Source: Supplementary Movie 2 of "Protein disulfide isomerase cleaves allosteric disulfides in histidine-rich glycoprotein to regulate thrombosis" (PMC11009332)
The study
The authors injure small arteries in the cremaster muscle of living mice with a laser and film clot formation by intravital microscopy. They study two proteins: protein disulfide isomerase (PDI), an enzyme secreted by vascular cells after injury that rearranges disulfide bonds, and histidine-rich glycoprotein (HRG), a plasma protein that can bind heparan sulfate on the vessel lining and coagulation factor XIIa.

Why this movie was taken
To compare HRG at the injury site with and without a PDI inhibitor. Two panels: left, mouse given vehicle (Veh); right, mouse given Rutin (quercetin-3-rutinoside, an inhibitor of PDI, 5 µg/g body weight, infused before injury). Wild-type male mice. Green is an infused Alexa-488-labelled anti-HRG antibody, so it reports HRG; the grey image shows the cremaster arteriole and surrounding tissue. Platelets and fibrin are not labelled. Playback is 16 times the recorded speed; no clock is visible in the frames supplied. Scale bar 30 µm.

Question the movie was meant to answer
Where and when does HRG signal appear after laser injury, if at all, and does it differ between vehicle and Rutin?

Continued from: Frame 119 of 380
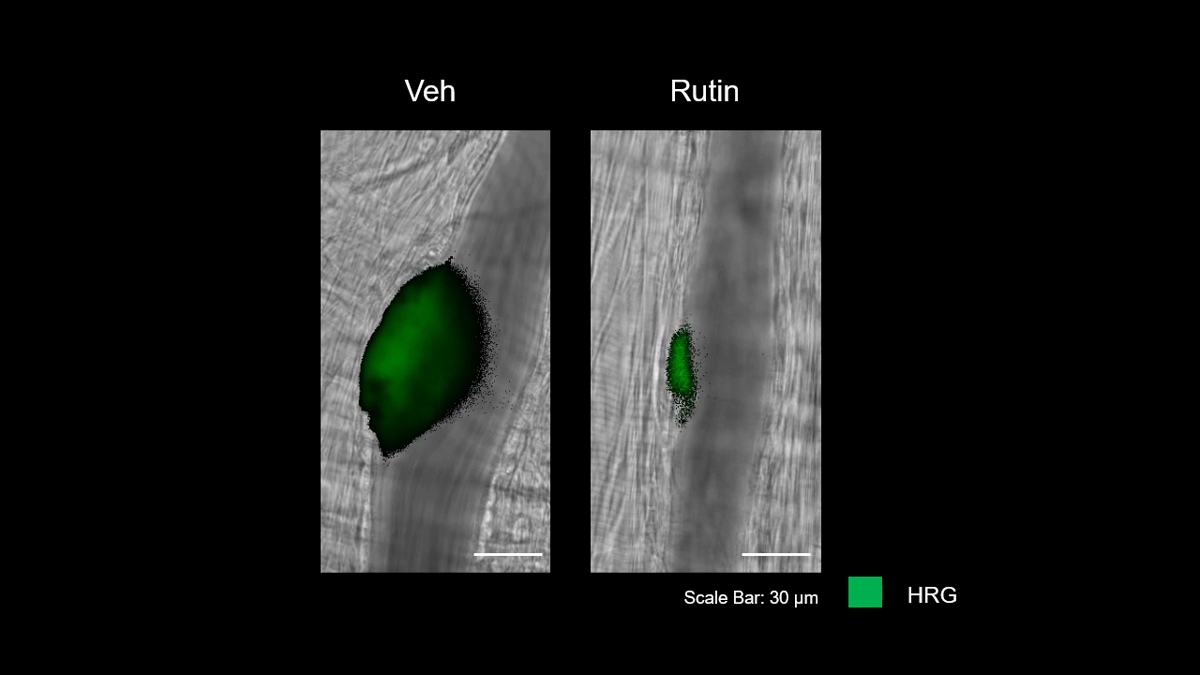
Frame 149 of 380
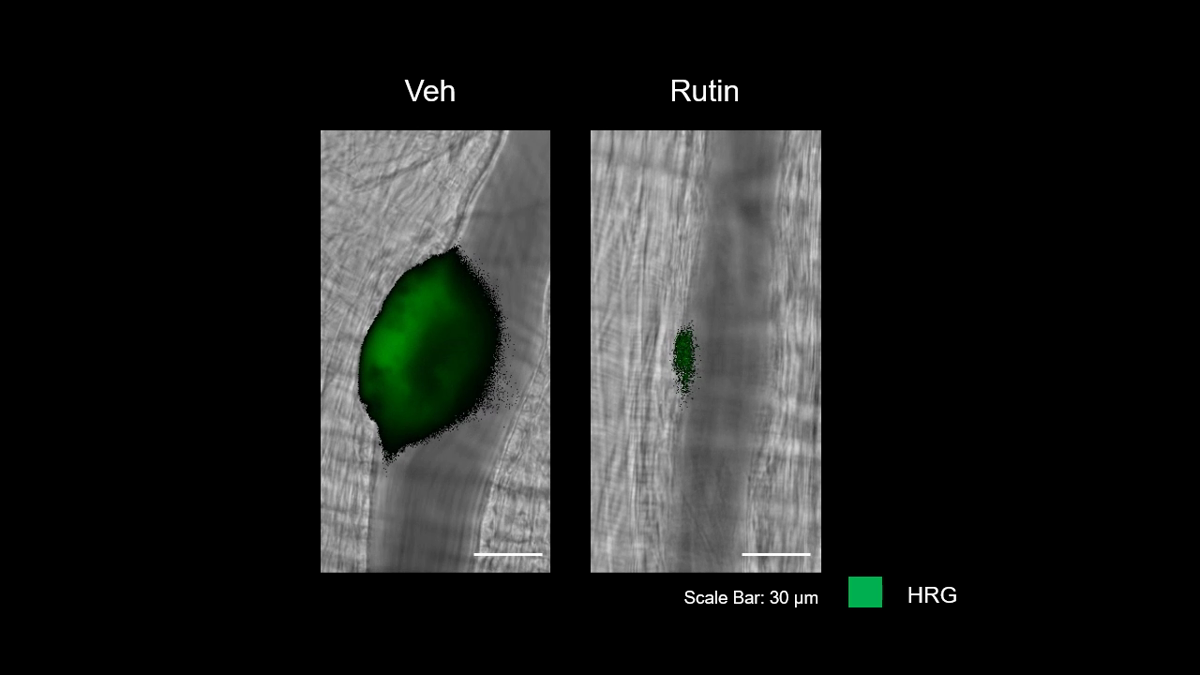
The vehicle deposit is gaining HRG unevenly, mostly on its tissue side. A band there has brightened clearly, and the HRG-poor pocket beside it has partly filled, which argues against ligands having been permanently destroyed there. The lumen-facing half stays dimmer, so HRG probably binds most densely near damaged wall, or in a packed platelet–fibrin core beneath a looser shell; platelets and fibrin are unlabelled. The footprint also grew by about 5 µm toward the blood and slightly along the wall, so my statement that it had almost stopped growing was premature. Part of this may be glow from the brighter core, and a mid-interval dip coincided with defocus. Streaked blood still passes.

In the Rutin vessel, HRG fluctuates with a modest downward drift: the strip brightened briefly, then dimmed and shortened from about 40 to 33 µm. Its weakest moments coincide with blurring of the adjacent wall, so focus explains some of the loss. With PDI inhibited, HRG is still held locally but not accumulating, although injury size remains an alternative.

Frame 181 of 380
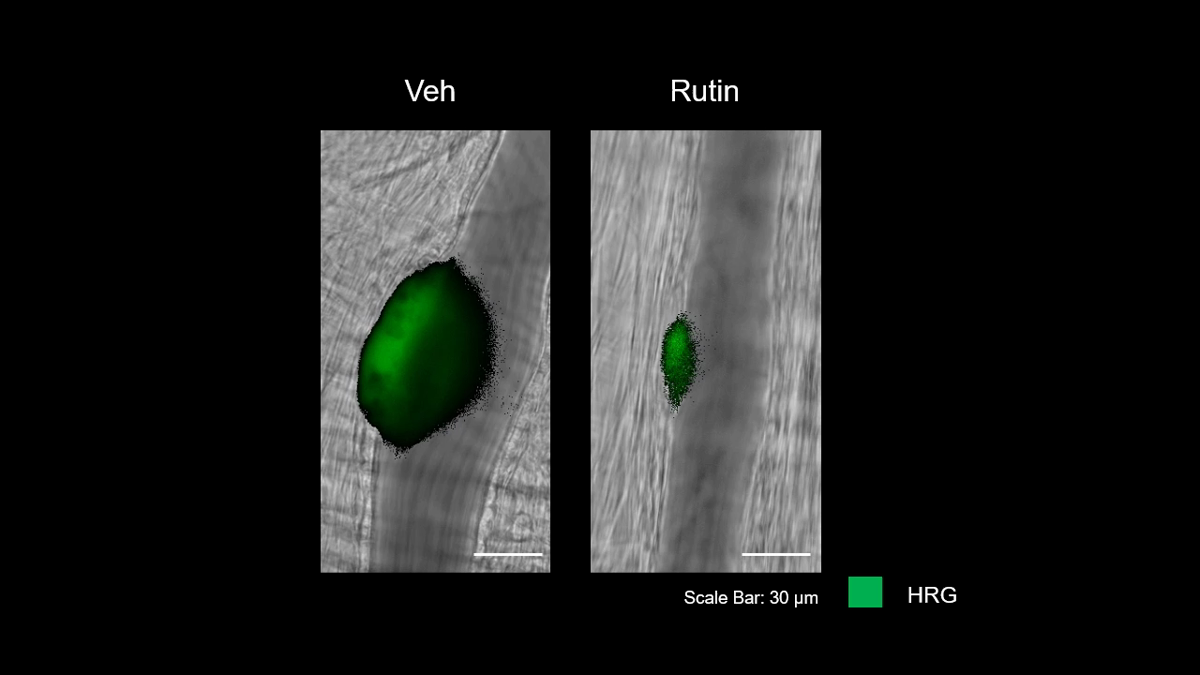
HRG is rising again at the Rutin wound. The strip brightened gradually, lengthened from about 35 to 45 µm and widened from 10 to roughly 16 µm, with its brightest part toward one end. My reading that HRG there was no longer accumulating was therefore too strong. With PDI inhibited, ligands such as damaged endothelium or a few attached platelets can probably still bind HRG. The last widening coincides with a change in the tissue plane in focus, so part of it may be optical. The deposit stays at the wall, and the constricted lumen has reopened slightly, from about 29 to 32 µm at one end, perhaps as smooth muscle begins to relax, though the same focus change could contribute.

The vehicle deposit has stopped expanding and loses a little of its margin, mainly late, when one pointed tip retracts and its length falls from about 94 to 87 µm. The tissue-side band meanwhile brightens by roughly an eighth, while the lumen-facing half stays dim, so HRG is still concentrating near the wall as the edge recedes. This fits shedding of loosely held material around a core that keeps binding HRG, although focus shifts also alter the threshold edge. Streaked blood still passes beside it. Specks toward the opposite wall come and go, so no second deposit is forming.

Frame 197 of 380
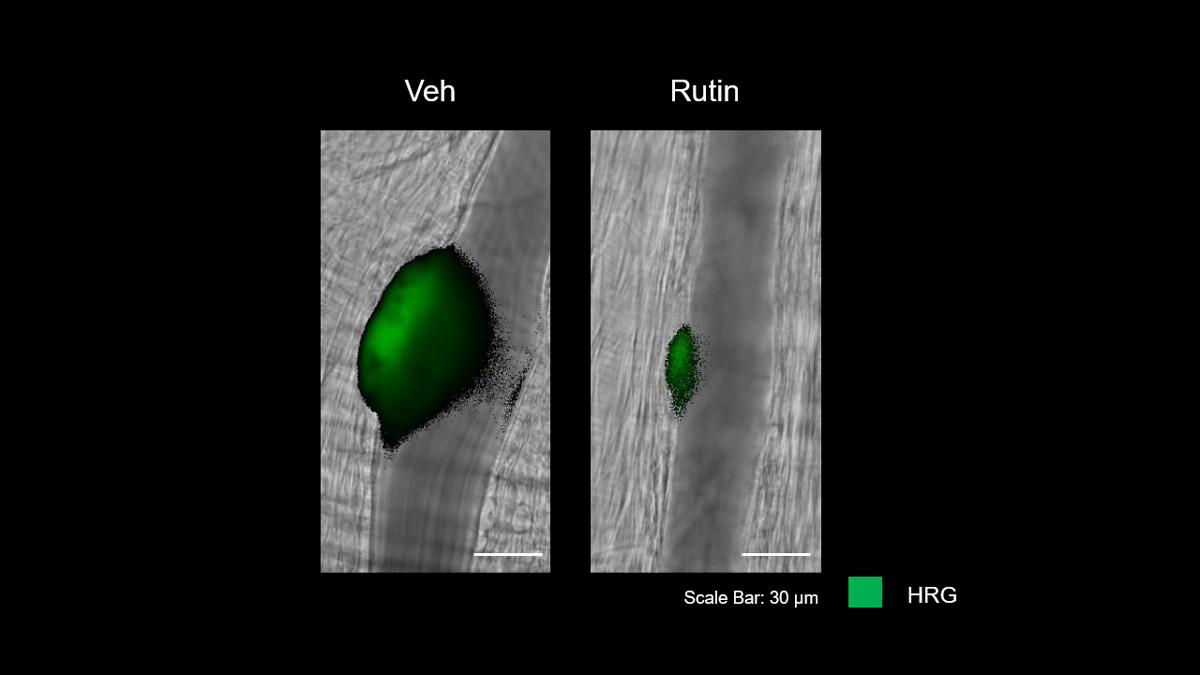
The vehicle wound is holding its HRG core while weak signal toward the opposite wall becomes more noticeable. The bright tissue-side band and HRG-poor pocket keep their arrangement, shifting only slightly along the vessel, partly with tissue movement, so the tightly bound HRG has barely reorganised. The tip that retracted earlier has tapered out again along the injured wall, bringing the length back to about 90 µm. That loss was therefore probably fluctuation near threshold, and my inference of shedding is weaker.

Near-threshold specks appear across the lumen, thin out, then return more densely at the end, mainly beside the deposit and along the facing wall. They could mark loosely attached platelets or HRG on activated endothelium, but core fluorescence scattered at that wall is equally plausible. They do not yet establish a second deposit or a bridge, and streaked blood still passes.

In the Rutin vessel, the strip stays about 42–45 by 15 µm, so HRG captured despite PDI inhibition is being retained without clear further gain.

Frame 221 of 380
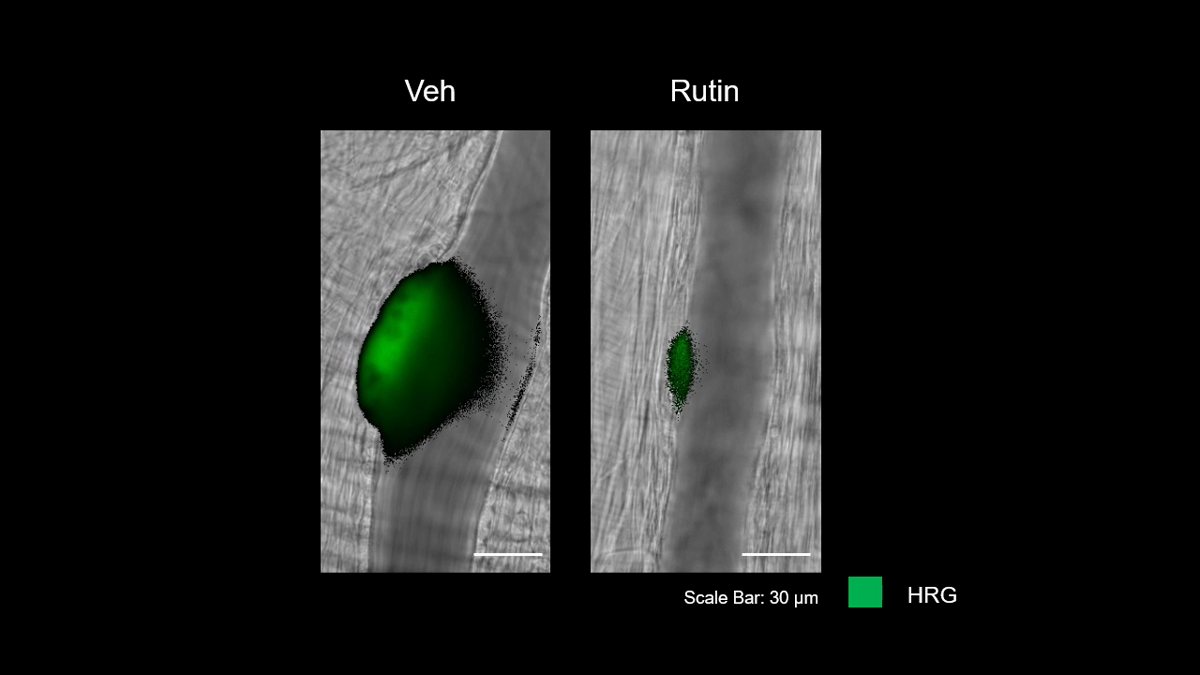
The vehicle wound is holding its HRG core nearly steady, and weak signal on the far side of the lumen has resolved into a thin line along the opposite wall. The specks there faded, then returned as a broken line about 50 µm long and only a few micrometres wide, while those spanning the lumen largely disappeared. This argues against an HRG-bearing bridge across the blood stream and fits a surface source: HRG on heparan sulfate of activated endothelium is possible. The line remains near threshold, however, and sharpens as that wall comes into focus, so core fluorescence scattered by the wall is at least as likely.

The core is still about 90 µm long, with its bright tissue-side band and HRG-poor pocket in the same arrangement and only a few per cent more signal. Net loading is therefore slow over this interval, though a stable pattern cannot show whether individual HRG molecules are exchanging. Streaked blood still passes.

In the Rutin vessel, the strip has narrowed slightly to about 38 by 13 µm, within its earlier fluctuations. With PDI inhibited, HRG remains at the wall without building into the lumen.

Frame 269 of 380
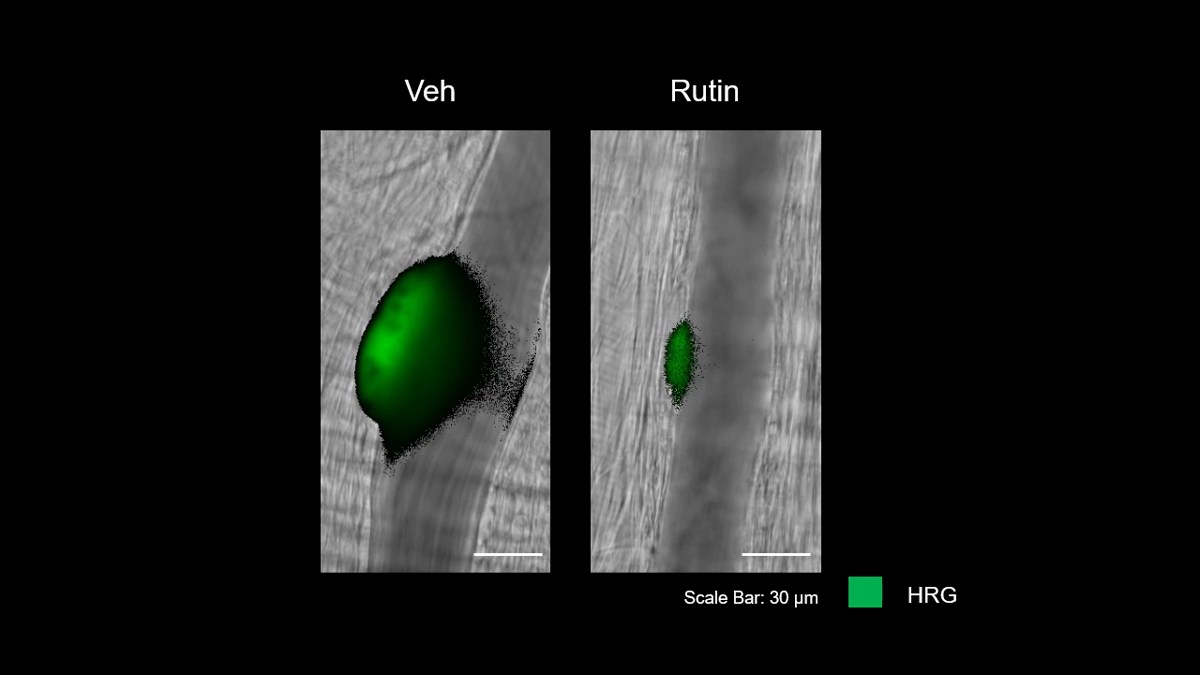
The vehicle wound is still loading HRG into its core while weak signal spreads again across the narrowed lumen toward the facing wall. The tissue-side band keeps its shape but brightens by about an eighth, and the core lengthens only from about 90 to 95 µm, so new HRG is mostly joining sites already in use near the wall. Specks returned early, varied in density but never fully cleared, and are now densest where they join the line on that wall. My argument against a bridge from their earlier disappearance is therefore weaker. Loosely attached HRG-bearing platelets or fibrin could extend there, above or below the focal plane, but glow from the brightening core crossing the display threshold could produce the same haze. Streaked blood is still visible beside and beyond the deposit, so this is not evidence of occlusion.

In the Rutin vessel, the strip widened slightly early, then held near 38 by 14 µm. With PDI inhibited, HRG is retained at the wall without sustained growth, though unequal injury size still limits the comparison.

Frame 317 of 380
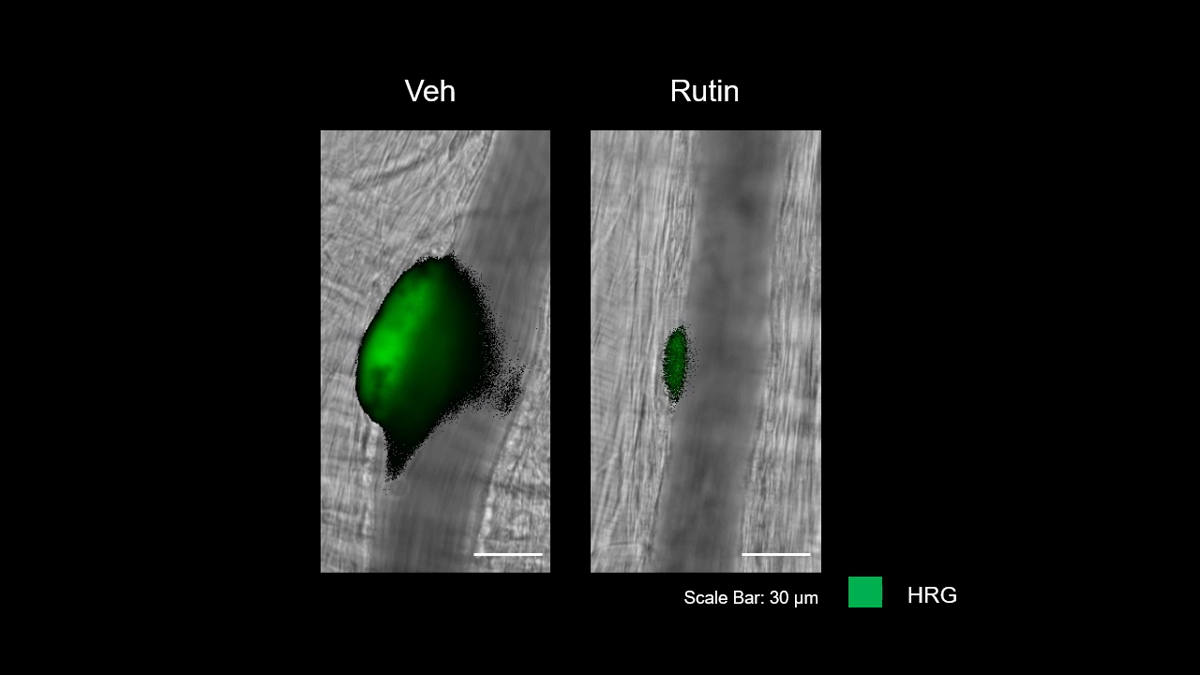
The vehicle wound is retaining its HRG core, but weak signal reaching toward the facing wall has not developed into a stable connection. The line on that wall broke up early as the wall blurred. The haze then thinned, thickened and thinned again, leaving only a small patch short of the wall. This weakens the bridge I reconsidered last time and favours core glow crossing the display threshold, although loosely held HRG-bearing platelets could also come and go. Blood still streaks past. The deposit remains about 95–98 µm long, with its tissue-side HRG-rich band persisting. Its HRG-poor pocket changes in contrast with focus, so that is not clear evidence of remodelling.

In the Rutin vessel, the strip has narrowed, mostly later in the interval, from about 14 to 11 µm, and shortened from roughly 38 to 34 µm. With PDI inhibited, some weakly bound HRG may be leaving, but this lies within earlier fluctuations; wall-bound HRG persists and the lumen stays open.

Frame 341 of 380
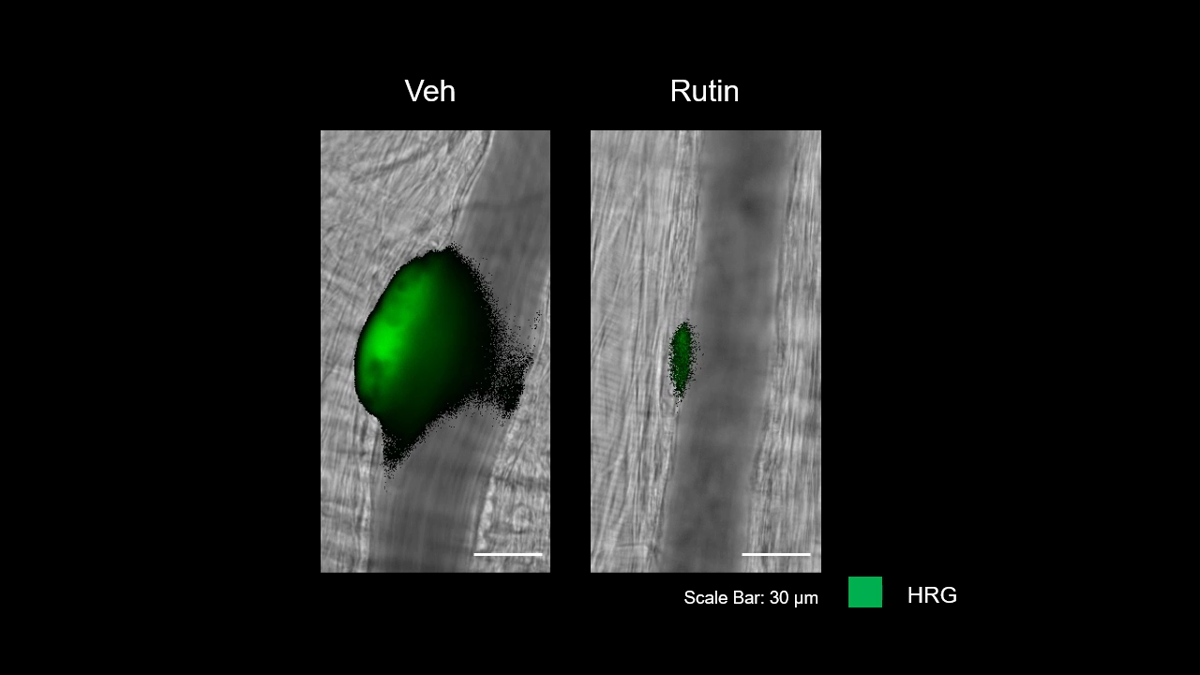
The vehicle wound is still adding HRG to its core while weak signal again thickens on the side facing the opposite wall. The tissue-side band stays in place but brightens by nearly a tenth, and the core stays close to 98 µm long, so the gain is in HRG density rather than deposit length. A small patch toward the facing wall becomes denser from mid-interval and by the end reaches the wall, joined to the core by speckled signal. I leaned too far toward its being transient, because it keeps returning at the same site. HRG-bearing platelets or fibrin lodged there, or HRG on activated endothelium, could explain that, but core glow repeatedly crossing threshold at a fixed scattering surface would too. Blood beyond the deposit remains streaked, so this is not evidence of occlusion.

In the Rutin vessel, the strip briefly lengthens, then returns to about 32 by 11 µm and moves sideways with the wall. HRG captured despite PDI inhibition therefore stays anchored to the vessel, with no lasting gain and an open lumen.

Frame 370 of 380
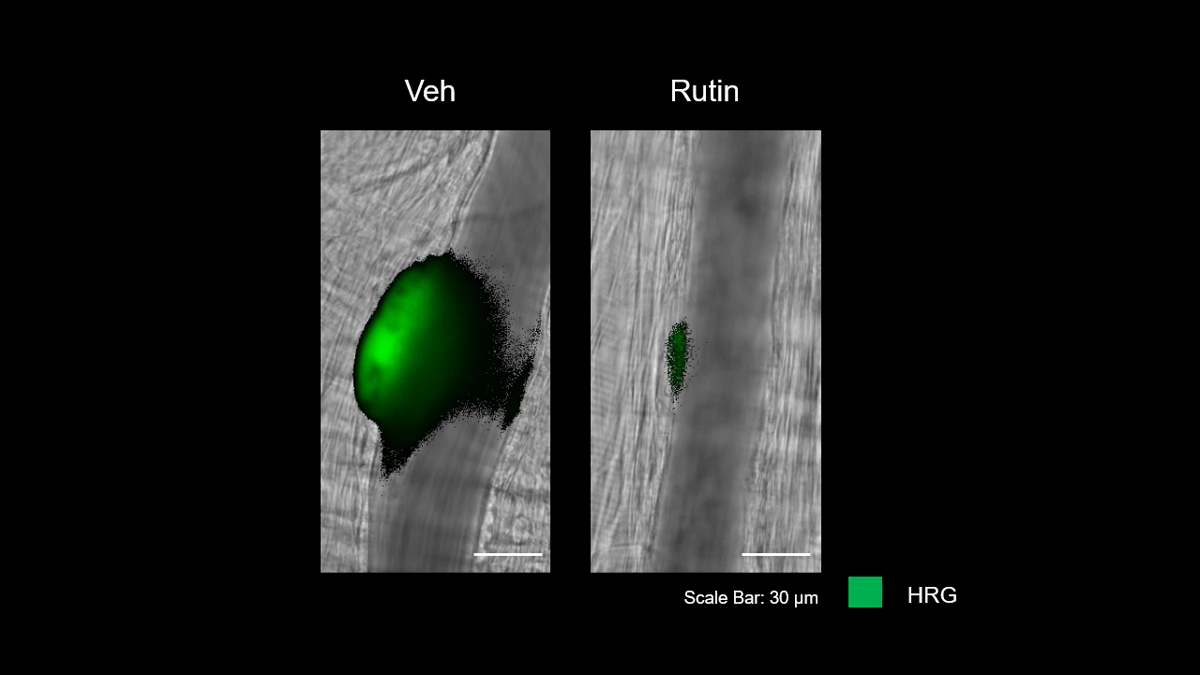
The vehicle wound is still gaining HRG while weak signal beside the facing wall persists and strengthens. The core's outline, tissue-side band and HRG-poor pocket keep their arrangement, but the band brightens by nearly a tenth, so capture or antibody binding still exceeds loss. The facing-wall signal thins and thickens without clearing, and ends as a compact strip roughly 30 µm long against the wall, joined to the core by looser specks. Its concentration at the wall fits HRG on activated endothelium or a few adherent platelets, but it rises and falls with core brightness from frame to frame, so core light scattered there remains equally possible. Blood is still streaked beyond the deposit, so nothing shows occlusion.

In the Rutin vessel, the strip wavers, dims and ends slightly narrower, about 33 by 9 µm, still moving with the wall beside an open lumen. HRG therefore appears soon after injury in both mice, but builds into a large, lasting deposit only in the vehicle one. That is consistent with PDI activity promoting HRG accumulation, directly or through a larger platelet–fibrin binding surface, though one vessel per treatment cannot exclude unequal injury.

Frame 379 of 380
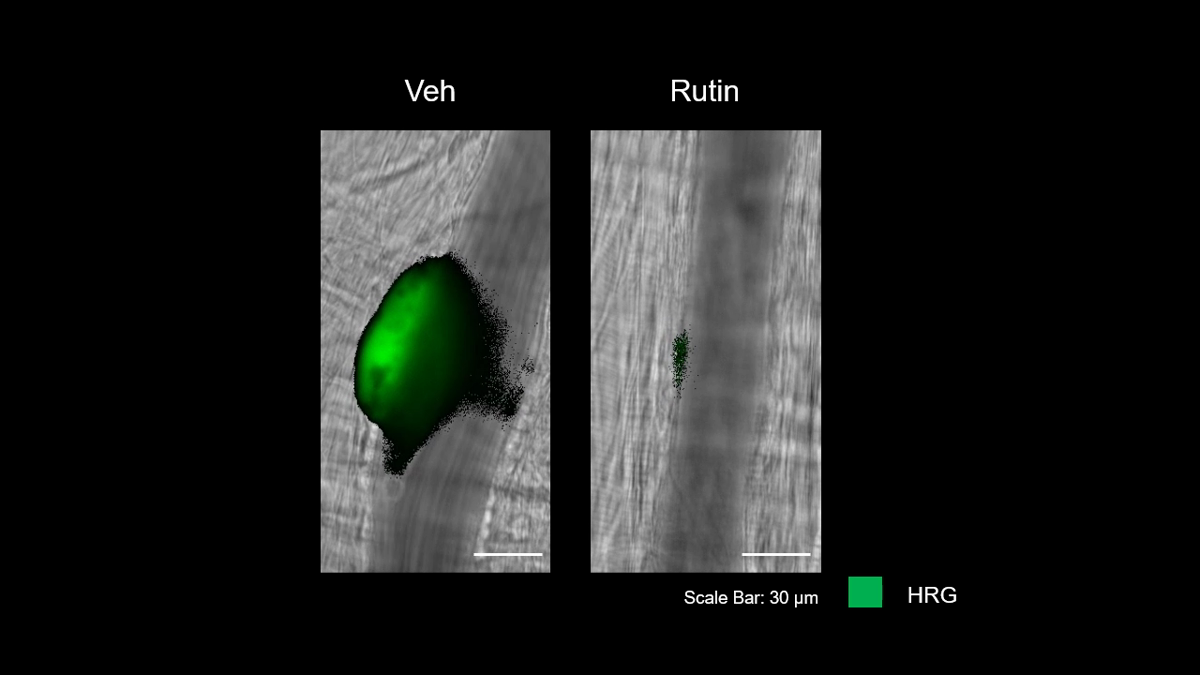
The vehicle wound ends the movie with its HRG core intact, still about 98 µm long, with the tissue-side band and HRG-poor pocket in place and brightness within a few per cent of its maximum. The injured wall is therefore retaining its HRG, whether the molecules are fixed or exchanging. HRG signal at the facing wall shrinks by roughly a third: its upper end breaks into specks and one small isolated patch, while a dense patch still touches the wall and remains joined to the core. The wall shifted in focus meanwhile, so this could be scattered core light falling below threshold, a thin layer of HRG on activated endothelium leaving the focal plane, or loss of a few loosely attached platelets. Streaked blood still passes.

In the Rutin vessel, the strip dims and shrinks, mostly mid-interval, to about 25–30 by 7 µm, the smallest since it formed. With PDI inhibited, HRG is probably slowly leaving a small set of binding sites, but surrounding tissue also loses sharpness, as at earlier low points. PDI inhibition thus accompanies a small, fading deposit rather than absent HRG capture; unequal injury remains an alternative.

